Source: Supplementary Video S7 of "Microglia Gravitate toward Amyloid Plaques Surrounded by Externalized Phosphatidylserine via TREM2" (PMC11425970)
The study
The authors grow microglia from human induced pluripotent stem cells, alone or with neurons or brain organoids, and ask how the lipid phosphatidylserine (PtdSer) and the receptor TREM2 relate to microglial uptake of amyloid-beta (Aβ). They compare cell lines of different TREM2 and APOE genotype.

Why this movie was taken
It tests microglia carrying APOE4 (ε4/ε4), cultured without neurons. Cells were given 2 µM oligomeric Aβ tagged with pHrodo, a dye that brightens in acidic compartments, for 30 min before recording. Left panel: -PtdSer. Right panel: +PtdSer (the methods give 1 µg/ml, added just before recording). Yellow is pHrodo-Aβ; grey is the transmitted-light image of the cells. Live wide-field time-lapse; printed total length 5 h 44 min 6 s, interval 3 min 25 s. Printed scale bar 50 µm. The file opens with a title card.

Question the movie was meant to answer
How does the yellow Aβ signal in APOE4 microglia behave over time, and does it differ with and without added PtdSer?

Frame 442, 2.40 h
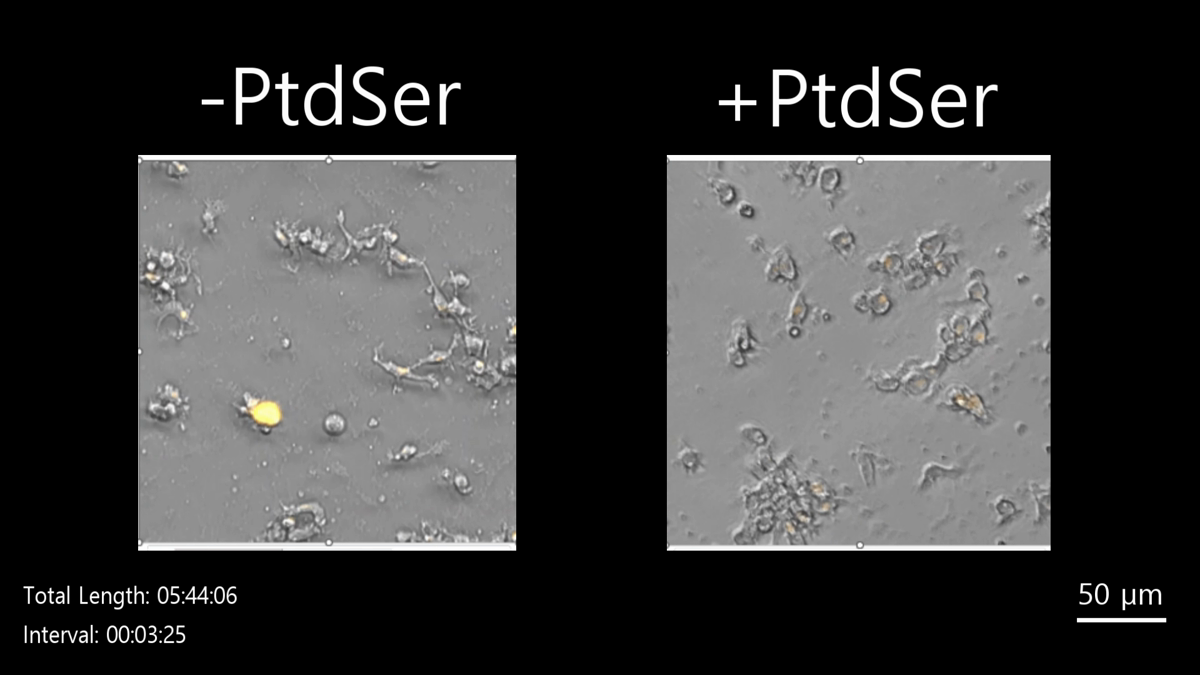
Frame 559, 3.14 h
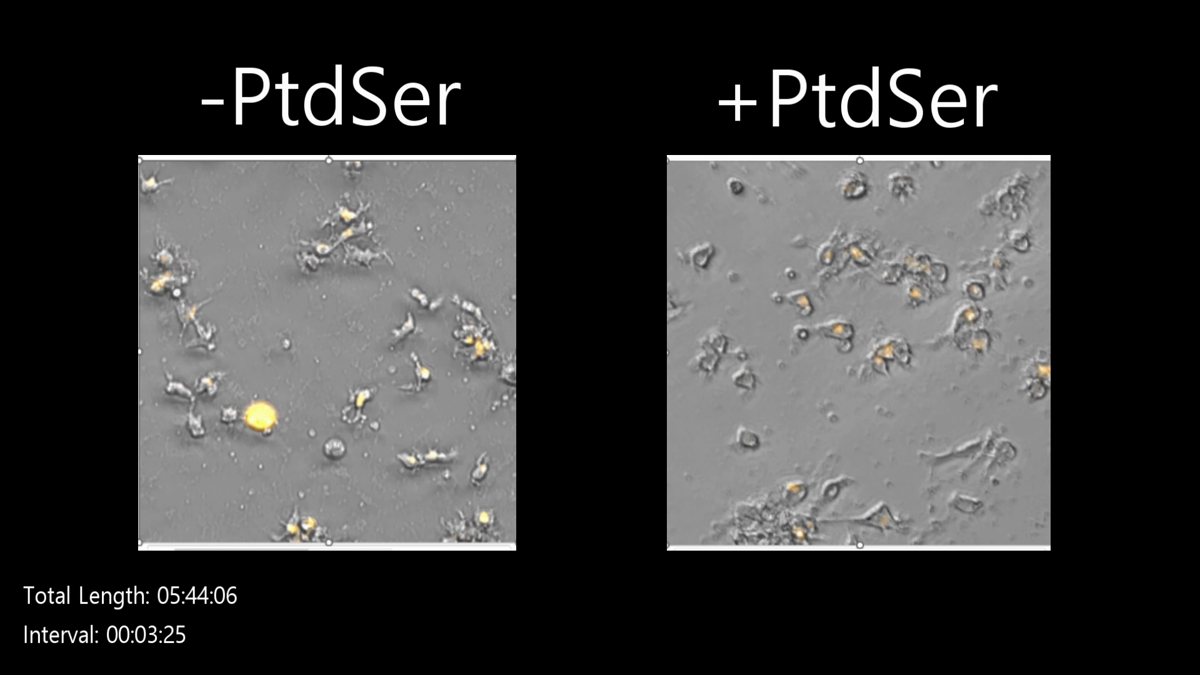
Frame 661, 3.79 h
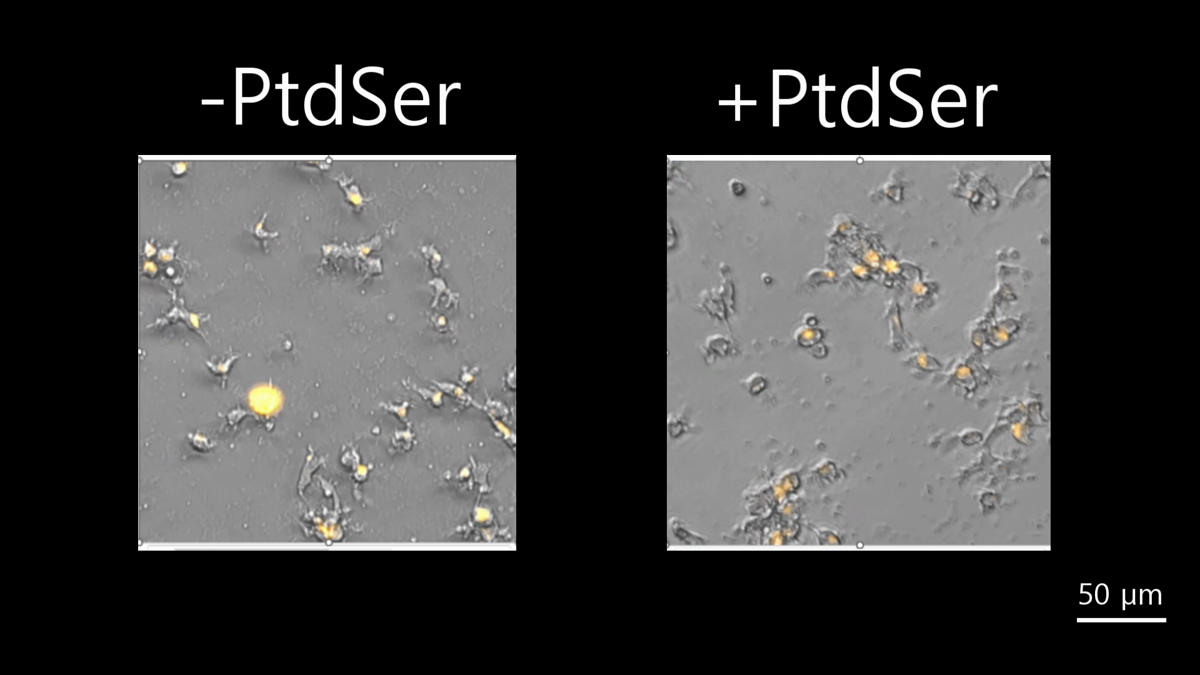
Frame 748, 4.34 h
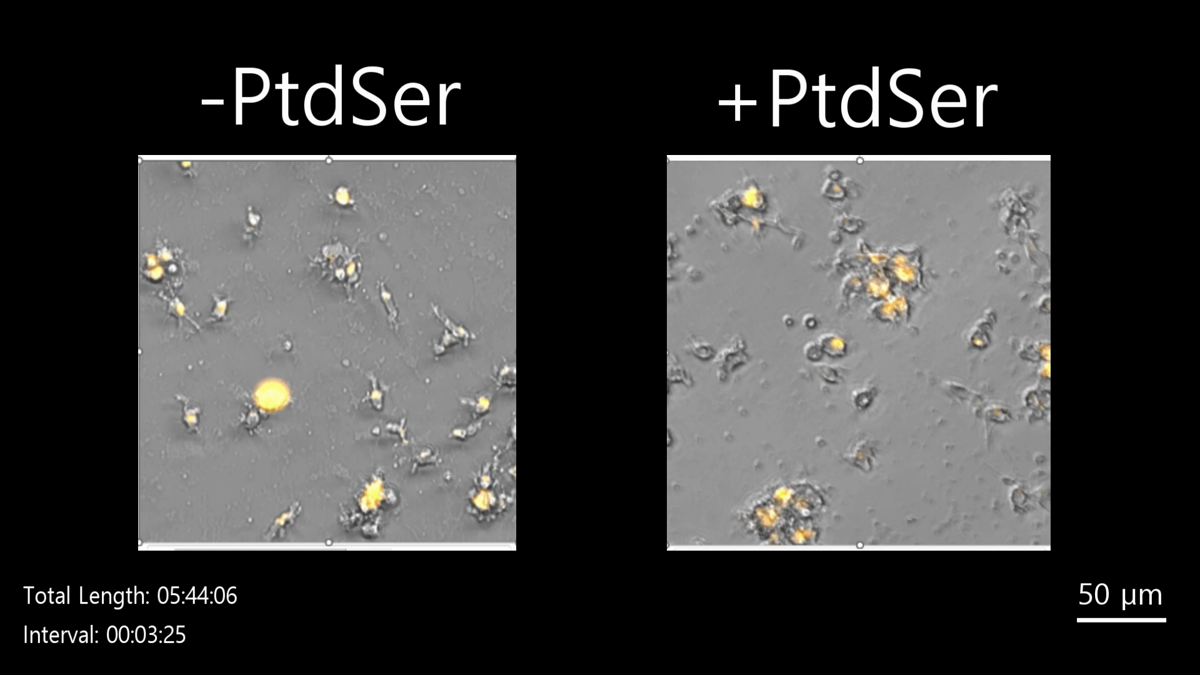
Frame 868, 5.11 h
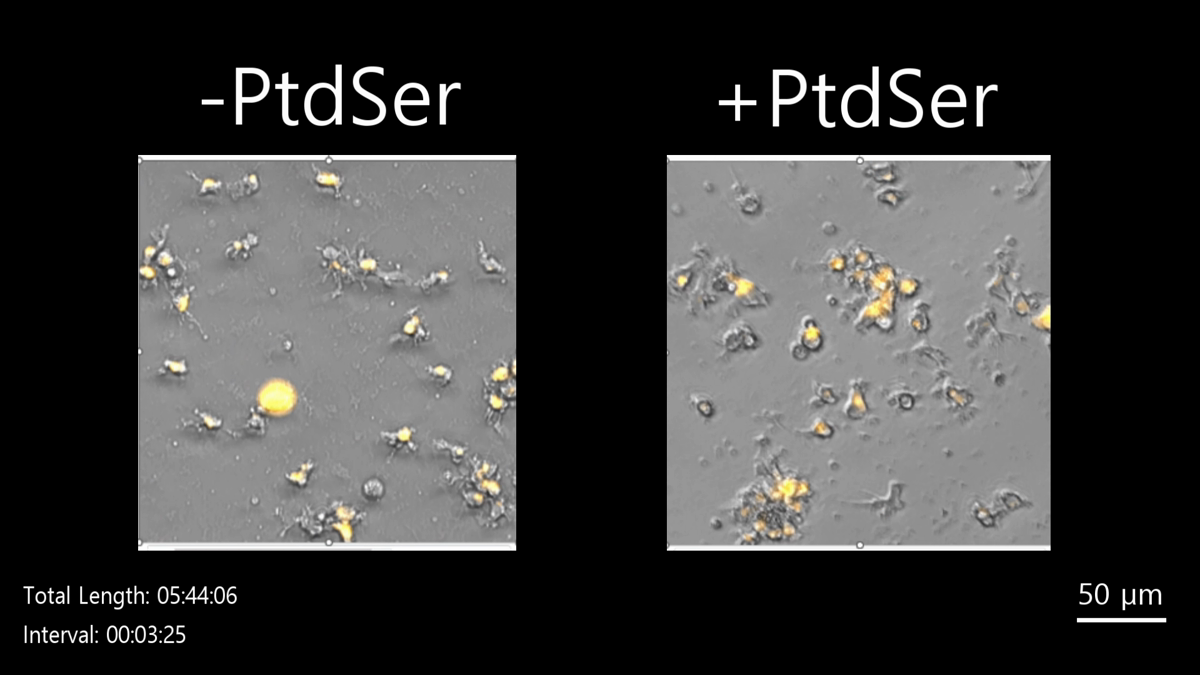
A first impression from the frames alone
A stationary dark body vanishes where a strongly loaded microglial cell passes: possible pickup or engulfment. Seen: a compact, smooth, dark body stays in nearly the same place from about 2.78 to 3.93 h. The most strongly pHrodo-bright cell in this field enters at about 3.93 h and lies over that place by 4.10-4.26 h. When the cell has moved away (by 4.59 h), no dark body is visible there. The notes describe the cell's entry but not this disappearance. Known: microglia engulf dying cells and fragments. Inference: the loaded cell may have engulfed the body, or carried or pushed it off, which would mean heavy Aβ loading does not abolish phagocytosis in an APOE4 cell. A small pale sphere seen nearby later (about 4.75-5.40 h) could be the same body displaced, which would argue against engulfment.

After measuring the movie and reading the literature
Microglial cell carries dark body, then drops it
In one event, a microglial cell heavily loaded with amyloid-beta picked up a small dark round body, and about an hour and a half later a body of the same size and darkness was left almost 60 µm away, so carrying and release is more likely than eating.

What cannot be decided comes first: this is one event, in wide-field images, with the body unrecognisable for about 17 minutes. No dye shows whether it was on or inside the cell, or whether it was a dead cell.

The first reader saw a dark round body vanish as the brightest Aβ-loaded microglial cell passed over its place, and asked whether it had been eaten. The disappearance is real. Following every recorded image past the reader's last frame gives a different ending.

From 2.7 to 3.97 h the body, about 8.8 µm across, lies nearly still in the upper left of the +PtdSer culture. Earlier it had changed position beside another microglial cell. At 4.02 h the loaded cell touches it, and it moves about 7 µm towards the cell and rides on its leading edge. After the gap (4.17-4.45 h) a dark round body travels with the cell in most images, 6.5-13 µm from the yellow mass. At 5.42-5.53 h the cell walks away and a still, isolated body remains. Its size and darkness match the original, and it lies about 58 µm from the pickup point.

I tested whether it could be just any body. In 74 distinct images, 35 hold an isolated blob of this size and darkness. In all 35 this body's position is among the hits, scoring 0.85 or more in shape. Two images hold a second blob, at 0.59-0.60, and 260 other blobs score at most 0.76. Against this, the test is blind to bodies touching cells, and the cell group holds other round lumps before and after. A swap is therefore unlikely but possible.

The best reading is binding, carriage and release without digestion (about 0.70). Uptake followed by expulsion is possible (0.14): at frame 713 the body lies well within the cell outline. The movie does not show that heavy Aβ loading spares phagocytosis, nor that it blocks it.

Two related cases in S7 and one in the APOE3 movie S2 show round bodies handled by microglia and left whole. None repeats the full sequence, and no genotype or PtdSer effect is claimed.

The source paper plots Aβ uptake and counts dead cells and velocity in Figure S9, but in what I read it does not report this handling. Aborted phagocytosis, including release of the target, is known in zebrafish microglia. What is left as new is one example in a human Aβ-loaded cell.

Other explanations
1. Taken in, then expelled intact: about 0.14. Compatible with frame 713 and the gap; no closed vacuole shown. 2. Identity swap: the original was eaten or retained and the released body is another from the cell group: about 0.11, including the first reader's engulfment reading. For: the gap, and other lumps in the group before and after. Against: size, darkness and template match, and no second match among isolated blobs. 3. Pushed off and equal to the later pale spheres: rejected; one enters from the top edge at 833-841, the others are 84-98 px with score 0.72 or less. 4. Drift, focus or splice: rejected, under 0.03; the body is still before and after, and displacement begins at cell contact. The remainder is unassigned.

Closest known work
Nearest: PMC9674339 (passages opened). Zebrafish microglia close almost 60% of phagocytic cups and abort about 40%; a target released again counts as aborted. Same: contact without lasting uptake. Different: in vivo, labelled apoptotic neurons, minutes. Left as new: one example, in a human iPSC-derived APOE4 microglial cell loaded with Aβ, of an unidentified body moved about 58 µm before release. PMC10820749 (passages opened): glia hold, pass on and wrestle for dying cells in zebrafish retina; no hand-over is shown here. PMC6509203 (passages opened): N9 microglia with ApoE4 take up more apoptotic cells and less Aβ; here nothing is shown to be eaten. PMC4669813 (abstract only): Mer mediates tethering as well as phagocytosis. PMC11524473 (abstract only): microglia eating microglial debris.

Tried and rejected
Template tracking through contact: scores fell to background, so that part is by eye. My first statement that two such bodies never coexist came from 23 sampled images; on all 74 it needed narrowing, because 2 images have a second blob of like size and darkness but poor shape match. Automatic tracking of the -PtdSer pale sphere failed at frames 739-781 (0.48-0.65) and is not used there. The pale-sphere identity was rejected. A vacuole search in the blue channel found round lumps but no certain one. No genotype or PtdSer comparison was made.

